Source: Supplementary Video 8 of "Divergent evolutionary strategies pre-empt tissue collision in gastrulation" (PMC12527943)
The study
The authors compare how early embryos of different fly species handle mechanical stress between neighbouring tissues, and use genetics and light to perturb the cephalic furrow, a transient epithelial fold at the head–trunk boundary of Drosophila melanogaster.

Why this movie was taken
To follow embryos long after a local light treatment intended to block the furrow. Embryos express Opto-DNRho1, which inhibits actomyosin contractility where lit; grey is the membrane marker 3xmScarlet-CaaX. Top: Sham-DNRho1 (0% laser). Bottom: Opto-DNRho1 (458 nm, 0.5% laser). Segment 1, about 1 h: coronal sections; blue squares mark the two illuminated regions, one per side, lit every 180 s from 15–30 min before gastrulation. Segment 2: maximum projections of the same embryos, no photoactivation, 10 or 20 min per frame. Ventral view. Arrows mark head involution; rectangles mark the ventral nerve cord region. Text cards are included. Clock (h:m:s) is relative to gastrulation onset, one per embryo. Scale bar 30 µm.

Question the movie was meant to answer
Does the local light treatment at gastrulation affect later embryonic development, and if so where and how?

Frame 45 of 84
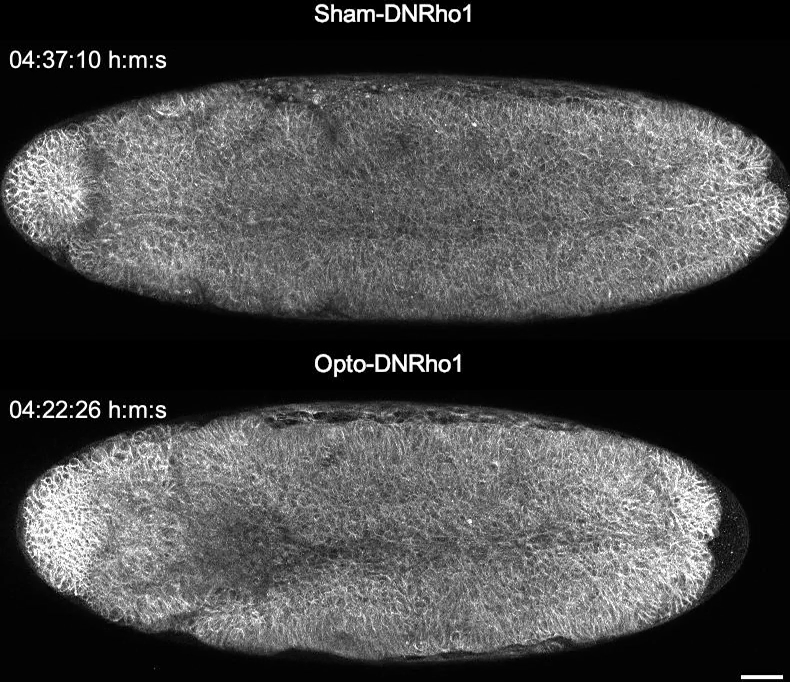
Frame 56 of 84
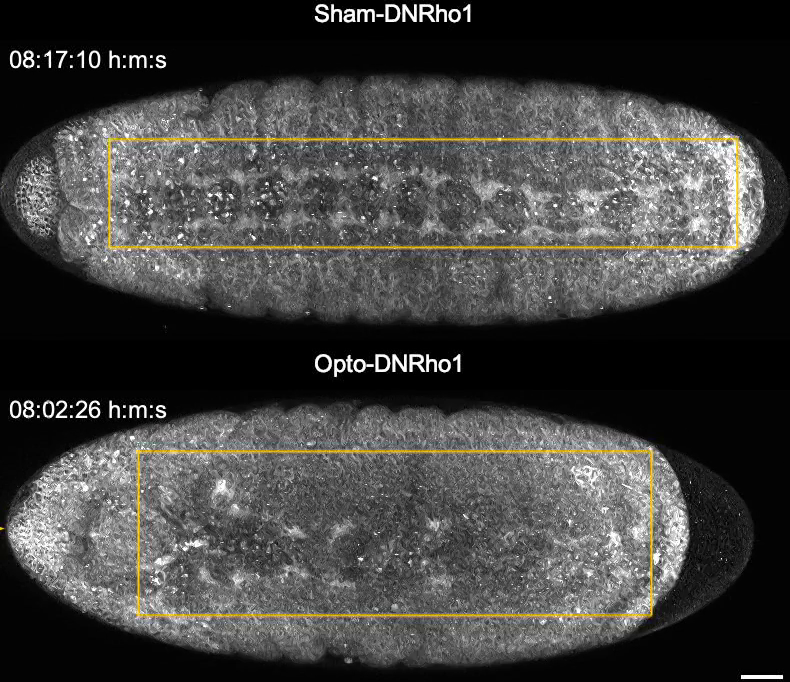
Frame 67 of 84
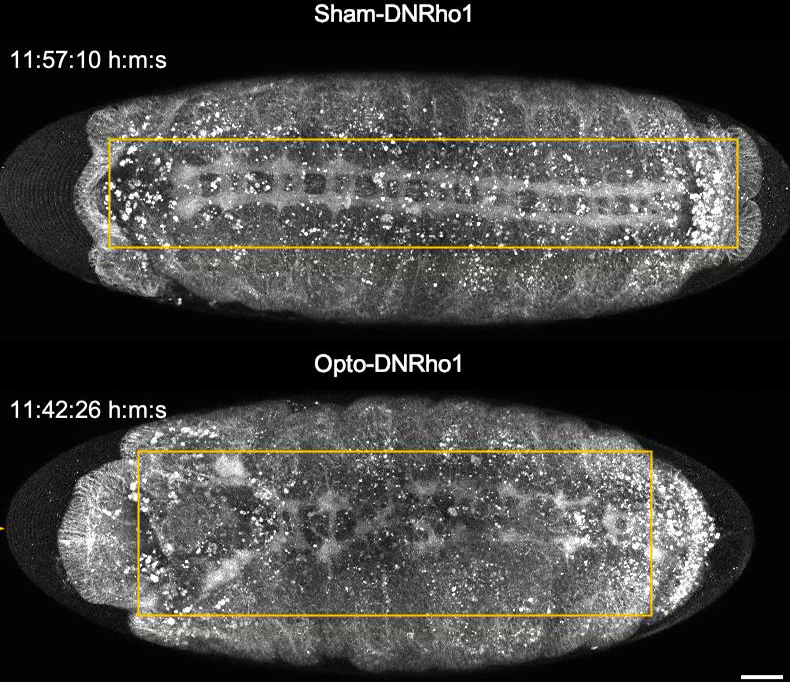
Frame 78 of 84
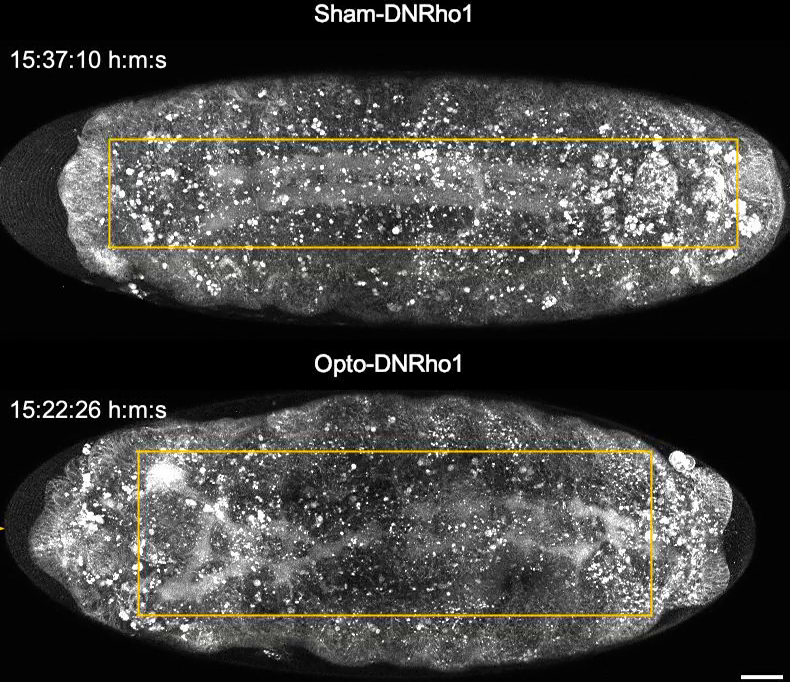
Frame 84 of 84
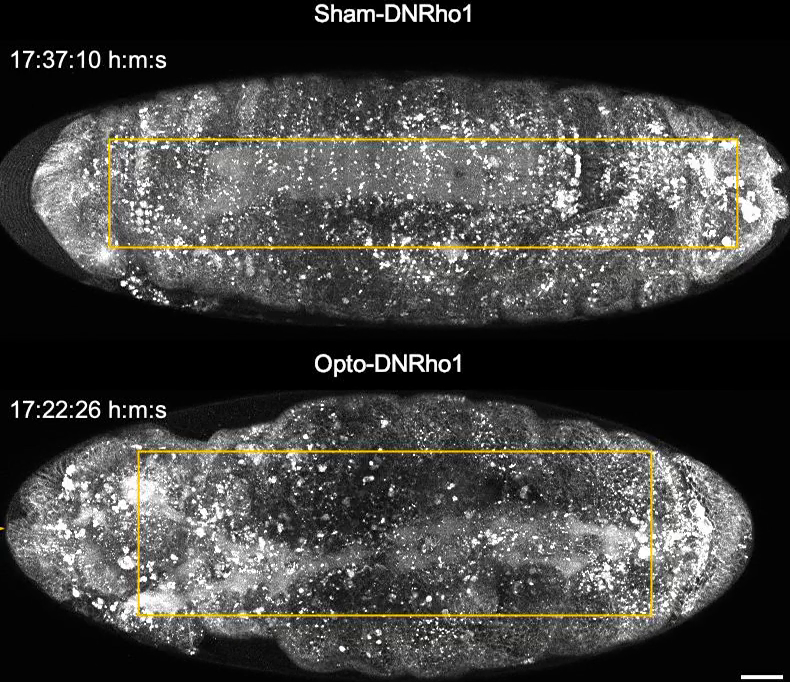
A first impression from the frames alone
Cord defects reach far from the lit head–trunk sites, with an oblique bridge and a split posterior end. Frames: the sham forms a paired ladder by 8:17. The treated cord has sparse clusters, an anterior piece with ring-like units, a weak mid-trunk stretch crossed by a thin oblique tract, and posterior limbs that diverge until about 15:42 before merging into a crooked band. Local inhibition for about an hour would not be expected to damage the mid-trunk and tail cord directly. Inference: early midline skew, or loss of alignment between left and right halves, may be carried along the axis. The segment-like units suggest that patterning partly survived while layout failed.

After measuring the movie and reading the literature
Wide nerve cord with a slanting tract
In the one light-treated fly embryo shown, the nerve cord stays too wide as far as the tail, and at one mid-body unit the two sides are weak and out of place while a slanting nerve-like tract crosses the midline there, for reasons this movie cannot tell.

This is one treated embryo and one sham, so what follows is description. The tests that the causal claim needs (axon and midline stains, embryos lit away from the furrow, more treated embryos) could not be run.

The late cord of the treated embryo is abnormal far behind the head-trunk boundary. The sham forms a regular ladder by about 8 h and its limbs draw together. In the treated embryo clusters are sparse, and the rear limbs are wider than the sham's between about 10 and 15 h (up to 33 against 20 um). They are not wider at 16:22, and a few early bins were narrower. The late 'merging' is not part of the defect, as the sham's limbs blur into one band too.

The oblique bridge is real. It appears at about 9:20-10:00 and lasts to the end, while the sham's best lines stay near longitudinal in 16 of 16 sampled frames. It is not unique: oblique pieces win in 18 of 30 treated windows, against 0 of 30 in the sham.

I first read the bridge as crossing a missing cord unit. That did not survive. An unsupervised detector finds the lower node there in 8 of 8 frames, weak and shifted about 16 um to the midline, lying on the tract. The upper node is inside its row in 2 of 8 frames and otherwise unclear. A displaced, weak unit with a detour is the better description; depth may hide the rest. Similar crossings follow mis-specified rows in midline mutants.

The first reader's inference is neither shown nor excluded. The early bow was mostly gone by 2:02, though later estimates drift, and the authors report cord defects independent of midline distortion. But a sideways shift of one unit leaves room for a local deflection. A register shift is unlikely: 5 of 5 clear node pairs match within 7 um.

The upstream cause is open. The paper finds cord defects in 80% of 25 treated embryos against 31% of 35 shams, which supports a treatment effect. The background is fragile (unlit mounted embryos hatch at 36%), a referee objected on that ground, and shams got no light. A dark ventral band and patch in this embryo could mean poor ventral closure or only depth.

The paper prints this embryo (Fig. 4e) and names its class as disrupted or splayed. What is left as new is the axial reach, the tract route and the displaced unit, in one embryo.

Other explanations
(A) Early midline skew carried along the axis. FOR: bow of about 18 um at 0:42; one unit is displaced sideways later, so a local midline deflection remains possible. AGAINST: the bow is mostly gone by 2:02 (y 143-155), although later estimates drift again (147-186 at 6:02); the paper finds VNC defects independent of midline distortion. 0.2.
(B) Left-right register shift along the axis. AGAINST: 5 of 5 clear node pairs at f62 differ by 0-10 px (7 um or less). The site at x about 365 cannot be scored, as its upper node is unclear. 0.07.
(C) Fragile background. FOR: sham VNC defects 31.4% v 80%; unlit mounted embryos hatch at 36% v 91% wild type; a referee raised it. AGAINST as sole cause: treated excess, P = 0.0002. 0.3.
(D) Off-target inhibition, poor ventral closure or light damage. FOR: wider dark ventral band at 0:42 (14-24 v 4-15 um), dark ventral patch until about 7 h; sham got 0% light. AGAINST: clocks differ (42 v 57 min), depth darkens projections, authors report normal ventral furrow closure and excluded embryos with widespread death. 0.2.
(E) Focus, depth, roll or delay. Depth or focus could hide the upper node at x about 365; roll can bend the last frames. Neither readily makes an 8 h diagonal tract. 0.15.
(A), (B) and (E) concern the pattern, (C) and (D) the cause, so they need not sum to one.

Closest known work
PMC12527943 (opened; nearest): same embryo, same splayed/disrupted class and population counts; what is left is the position along the axis, the slanting tract and the displaced unit, in one embryo. PMC3873230 (opened, passages): in midline mutants tracts stall, break or cross the midline at a mis-specified row; same kind of crossing, genetic cause. PMC9905486 (opened, passages): disordered fascicles with failed condensation; JNK cause. PMC12527948 (opened, passages; companion): ectopic folds without the furrow; no late cord in those passages. PMC8896829: abstract only.

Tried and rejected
Missing-neuromere reading: rejected by the unsupervised detector (lower node in 8 of 8 frames). Epidermal groove detection, to ask if a segment is absent: methods disagreed and failed in the sham too. Two-peak fits in head-end and bridge bins: unreliable. Dark-band tracking jumped at some sham bins. Searches for a mechanical cause of cord gaps or for such detours after local injury found no match. Not possible here: axon or midline stains, a lit control with normal furrow, a second treated embryo.

